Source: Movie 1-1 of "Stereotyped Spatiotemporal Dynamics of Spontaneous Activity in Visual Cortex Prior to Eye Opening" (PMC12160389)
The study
The authors image spontaneous activity in the visual cortex of young ferrets, postnatal days 23-28, about 4-9 days before eye opening, and analyse its structure in space and time. Animals are under light isoflurane anaesthesia, in a darkened room facing a black screen.

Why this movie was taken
It shows examples of single spontaneous events. Neurons express the calcium indicator GCaMP8m from a virus injected into layer 2/3 (synapsin promoter). Wide-field epifluorescence through a cranial window, 50 Hz (20 ms per imaging frame). Greyscale; the data are deconvolved by subtracting the decayed previous frame, so brightness reports new activity rather than lingering calcium signal, then mildly Gaussian low-pass filtered. Single panel. Four separate events play one after another, each preceded by a blank title frame; the printed clock is in ms relative to event onset (0 ms) and should restart for each event. Which animal is shown is not stated. No scale is stated for the movie; fields of view in the study were about 5.5-9 mm².

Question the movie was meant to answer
Where in the field does activity appear during each event, and does its spatial pattern change or stay the same over time?

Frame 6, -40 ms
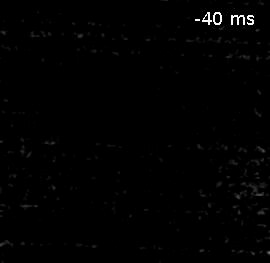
The layer 2/3 neurons of this young ferret visual cortex are in a quiet interval, 40 ms before the marked event onset. Only faint, scattered specks rise above the dark background, some lined up in rows as camera or processing noise would be, so I do not read them as firing cells. Slightly denser speckle near one edge of the field forms no coherent domain, and whether it is early activity cannot be told yet.

When these neurons spike, calcium enters through voltage-gated channels and binds GCaMP8m. The synapsin promoter drives the indicator in neurons generally, and wide-field imaging pools their cell bodies and neuropil, so each bright patch would report a local population. Because the decaying calcium signal is subtracted, darkness here means little new activity; subthreshold input would be largely invisible.

In earlier work on ferrets before eye opening, spontaneous events formed distributed, modular patterns with a spacing of about 0.8 mm that foreshadow later orientation maps (PMC8654369). Retinal and thalamic input may help trigger events, but the modular patterns do not depend on feedforward input; recurrent cortical circuits, thought to combine local excitation with broader effective suppression, shape the patches (PMC11109213). The movie asks whether each event recruits a fixed set of domains or whether active sites change over tens of milliseconds.

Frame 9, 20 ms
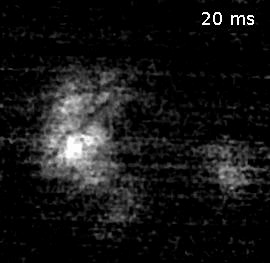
A spontaneous event has begun in layer 2/3, and within 20 ms it grows from one local focus to include a second population about 1.8 mm away. The cortex was still silent at -20 ms. At 0 ms several adjoining patches fired together, and by 20 ms the brightest new activity sits on one of these first patches, while the surrounding neurons have joined in a broader, uneven halo. A weaker domain has appeared across the field, with little activity between.

Recurrent excitation probably amplifies the first group, though GCaMP8m's own rise time may add some of the apparent growth. The distant domain could be recruited by shared thalamic input arriving slightly later, or through horizontal axons. At this age those axons reach only several hundred micrometres (PMC11109213), so a single direct link is unlikely and a relay through intervening cortex would be needed. No front is seen crossing the gap, although a weak or subthreshold one could be missed.

The earlier edge speckle vanished before onset. It lay close to where the distant domain has now appeared, so brief, weak firing there cannot be told from noise. The active pattern is already changing: it enlarges and gains a site.

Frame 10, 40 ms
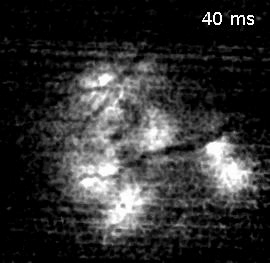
The event has changed from one dominant focus into a modular pattern, with several separate layer 2/3 populations now firing strongly together. The neurons that led at 20 ms show only moderate new activity, while the distant domain has intensified sharply. Faint sites along the margins of the first group have become strong domains, and another has emerged in previously quiet cortex between that group and the distant domain. Because the distant domain was active before this intermediate one, a simple wave spreading through neighbouring cortex is a poor explanation.

Recurrent excitation probably amplifies favoured local groups while inhibition limits activity between them. The first focus may be fading through inhibition, spike adaptation or synaptic depression; its dimming means less new activity, not that its calcium has cleared. The thin dark lines are probably blood vessels, so the cleft patch near the first focus may be one domain. In this event, active sites clearly shift within 20 ms.

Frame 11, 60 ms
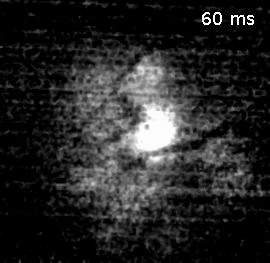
The event has narrowed to one dominant population: the intermediate domain, the latest to emerge and already strong at 40 ms, now fires so intensely that it saturates the display, hiding its true peak. Within the same 20 ms the distant domain has lost about three quarters of its new activity, and the strong marginal groups have fallen by roughly half to diffuse firing. A thin active strip just across the dark vessel line suggests that this domain continues beneath the vessel. A fainter neighbouring patch has also strengthened, so recruitment has not stopped entirely.

Excitation from the earlier domains, carried or relayed by horizontal axons, may have converged on this group, with local recurrent excitation then amplifying it; a delayed thalamic input could do the same. Inhibition driven by the active group may help silence the others, but their own adaptation or synaptic depression would also explain such brief firing. Calcium probably remains raised there, since the subtraction removes its slow decay. Domains in this event therefore peak in sequence, a timing that summing the whole event would hide.

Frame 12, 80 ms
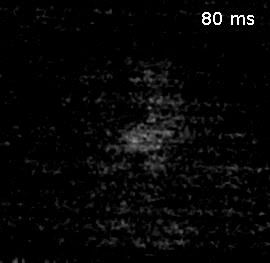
The event is collapsing: new firing in layer 2/3 has dropped to near background in 20 ms, and no new domain has taken over. The intermediate domain, intensely active at 60 ms, keeps only a faint remnant, and the diffuse activity across the surrounding cortex has almost gone. The neighbouring patch that had been strengthening has also faded, so that late recruitment did not develop.

The remnant is strongest toward one flank of the domain, about 0.3 mm from its former centre. A few late-firing neurons there could explain this, but imperfect subtraction of the large preceding signal could too.

Because the last domain is fading without a visible successor, excitation probably no longer outweighs inhibition, spike adaptation and synaptic depression, or the thalamic drive has ended. The movie cannot separate these. Calcium probably remains raised in the recently active neurons, so the spiking burst is much shorter than the raw fluorescence would suggest.

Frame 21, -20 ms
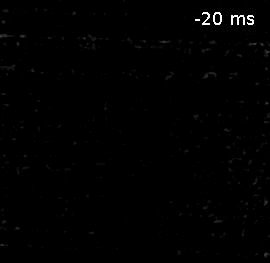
The first event finished and the layer 2/3 network is silent again, now 20 ms before the onset of a second event. By 100 ms the last domain's remnant had broken up into faint traces, with no domain reigniting, so visible new firing in the first event lasted roughly 80-100 ms. The clock has since restarted, but the interval between events is not shown.

During such pauses, neurons probably recover from spike adaptation and their synapses replenish vesicles, making the network excitable again, although the movie cannot show this recovery. No population stands out now: the few specks are isolated or lie in rows, as noise would. Any leading group is therefore either still below spike threshold or too weakly active to detect, and thalamic input may not yet have arrived. If this is the same patch of cortex, the coming event can test whether the same domains lead again.

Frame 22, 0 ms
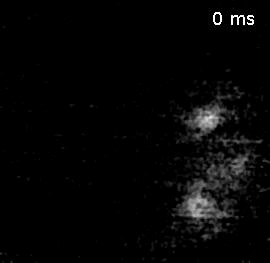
A second event has begun, and this time two separate layer 2/3 populations, about 1 mm apart, start firing strongly within the same 20 ms, with weaker, patchy activity between them. Both were silent at -20 ms, while the other half of the field remains quiet, so recruitment is regional rather than cortex-wide. The first event, by contrast, opened with adjoining patches and gained its distant domain a frame later.

Shared thalamic input could start both groups together. Alternatively, one may have led and recruited the other: in other cortex unmyelinated horizontal axons conduct at 0.1-0.6 mm per ms (PMC8523565), so a spike could cross this gap within one frame. At this age horizontal connections span only several hundred micrometres (PMC11109213), so the weakly active neurons between may have relayed it. Those neurons may instead be receiving local excitation held down by inhibition, or may simply be starting to fire. The thin straight streak there, and the flat edge of one domain, probably reflect camera rows or vessels rather than circuit boundaries.

Events therefore need not start from a single focus.

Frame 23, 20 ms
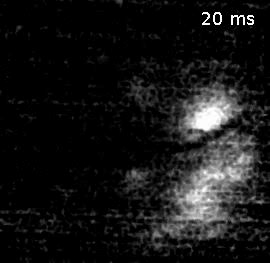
The two leading layer 2/3 populations now diverge: one intensifies in place, while the other spreads its firing into neighbouring cortex. The first keeps its centre and becomes by far the strongest source of new activity, with a weaker halo; its core saturates the display, so its true peak is hidden. Beside the second, the neurons that were weakly active at 0 ms have strengthened and merged with it into a broad, uneven band. They were therefore probably starting to fire, not being firmly held down by inhibition.

Strong local recurrent excitation could sharpen the first domain, while more even input or broader horizontal coupling could fill in the band. Indicator rise time may exaggerate both. The narrow dark cleft between them follows the same course as the dark line seen in the first event, so it is almost certainly a vessel rather than suppressed cortex, and both events come from the same patch of cortex.

Two faint patches have appeared toward the quiet half of the field. Each is at least twice as bright as the cortex beside it, so they are probably newly recruited domains.

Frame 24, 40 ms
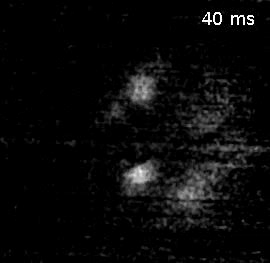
The second event has partly handed its activity on: the two faint patches at 20 ms were real recruitment, and these layer 2/3 populations now fire most strongly, while both leading groups are fading and total new activity has fallen by more than half. The dominant domain has dropped from display saturation to a weak remnant within 20 ms, and the broad band is dimmer, keeping its clearest firing on the flank nearest one of the new domains. A small third patch has appeared beside the other new domain, inside the half that was quiet at onset, but the far third of the field stays silent.

The new domains strengthened where they first appeared rather than sliding across the cortex, so the strongest activity has stepped between favoured sites roughly 0.8 mm apart. Horizontal axons or relayed excitation from the leaders could have brought these groups to threshold, with local recurrent excitation amplifying them, though staggered thalamic input could also fit. Inhibition, adaptation or synaptic depression may be weakening the leaders. As in the first event, sequential peaks change the pattern within one frame.

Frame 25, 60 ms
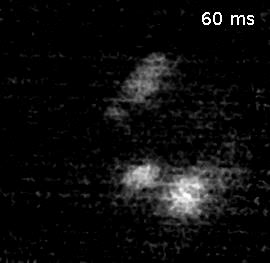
Firing has swung back toward cortex that was active earlier: one flank of the fading band, only moderately active at 40 ms, is now the strongest layer 2/3 population. The new domain beside it stays at least as active as before, so its neurons are probably still spiking, and weaker firing now bridges the two. The other new domain has dimmed but stretched into adjoining cortex away from its small neighbour, which is still weakly active, and the first leader's remnant is nearly gone. The far third of the field remains silent.

The event is therefore not advancing steadily in one direction. Horizontal axons from the new domain, only about 0.5 mm away, may have excited the flank, with recurrent excitation amplifying it; late thalamic input could also do so. Adaptation or synaptic depression evidently did not silence the whole band, though pooled fluorescence cannot show whether the same neurons fired again or previously quiet neighbours joined. Domains here overlap in time as well as peaking in sequence.

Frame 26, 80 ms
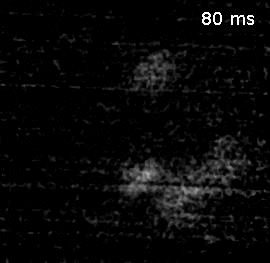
The second event is now winding down, but unevenly: new firing weakens in most of the active layer 2/3 populations, and the flank that dominated at 60 ms loses more than half of its activity. The new domain beside it fades by about half and now holds the strongest focus, so its neurons have kept adding activity from 40 through 80 ms. The flank's focus has broken into diffuse, patchy firing, while the limb of the band farthest from that domain holds its weak activity almost unchanged; no strong new centre forms there. The other new domain has shrunk to a weak patch lying slightly farther from its small neighbour, which is silent.

Firing this brief in the flank suggests rapid inhibition, spike adaptation or synaptic depression after its burst, while the new domain may be sustained by local recurrent excitation or continuing thalamic input. Unlike the first event's near-complete collapse by 80 ms, this one decays in several places at once. The straight dark line crossing both domains was absent at 60 ms, so it is camera-row noise, not a vessel or an inhibited boundary.

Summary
Layer 2/3 of this young ferret cortex behaves as an excitable network. It stays silent, then local populations fire in brief bursts at separate sites. GCaMP8m reports their pooled spiking, and subtracting the decay leaves mainly new activity. A vessel shadow in the same place shows that the four events come from one patch of cortex.

In the first, adjoining patches fired at 0 ms, and a domain about 1.8 mm away joined at 20 ms. Several domains were strong together at 40 ms, one dominated at 60 ms, and new firing nearly stopped by 80 ms.

In the second, two groups led at 0 ms. One peaked at 20 ms while the other broadened into a band. New domains led at 40 ms, firing returned to the band's flank at 60 ms, and activity faded unevenly at 80 ms.

In the third, firing began faintly at one side, extended through a chain of adjoining patches at 20 ms and filled a broad neighbouring band at 40 ms, more like a spreading wave. In the fourth, one focus held its place from 0 to 40 ms while enlarging; several separate domains joined at 60 ms, and a late one led at 80 ms.

Recurrent excitation, horizontal axons and thalamic input may recruit domains, although horizontal connections at this age span only several hundred micrometres (PMC11109213). Inhibition, adaptation or synaptic depression probably ends each burst. The movie cannot separate these.

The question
Activity begins at one or two sites, and in all four events the spatial pattern changes. The map at 20 ms still resembles that at onset (correlation 0.73-0.95), but by 60 ms the resemblance has dropped (-0.03, 0.39, 0.09 and 0.53 for events one to four). The strongest site moves within 20-40 ms in the first three events. Some domains persist: one in the second event stays active from 40 through 80 ms, and the fourth event's first focus stays active through 60 ms. The pattern is neither fixed nor wholly replaced. The second event left the far third of the field silent.

The answer is clear for these examples but partial overall: four events from one field are shown, and display saturation and imperfect decay subtraction could exaggerate differences in relative strength.

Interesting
1. Events share some domains but combine and time them differently. The first event's distant domain is active again in the other three, and both new domains of the second event recur in the fourth, whereas the first event's dominant domain stays almost silent in the second and fourth. Summed maps of the second and fourth events are alike (correlation 0.71); those of the first and second overlap only as much as chance (0.15), so they are different rather than mutually exclusive. Confidence is moderate for shared domains and low for any competition between them. Correlating many events in this animal, against shifted controls, would test it.

2. One new domain in the second event, besides dimming, shifts its centre by about 0.2 mm between 40 and 80 ms, away from its small neighbour. Local spread may therefore coexist with jumps between domains. Confidence is moderate for the shift and low for the mechanism. Two-photon imaging could show whether neighbouring cells fire in sequence; voltage imaging could reveal a subthreshold front.

3. The band's flank strengthens again at 60 ms after fading at 40 ms. Reciprocal excitation from the adjacent domain, about 0.5 mm away, may restart it. Confidence is moderate for the rebound and low for the cause. Optogenetically silencing that domain, or separately the thalamic input, should show which source is needed.

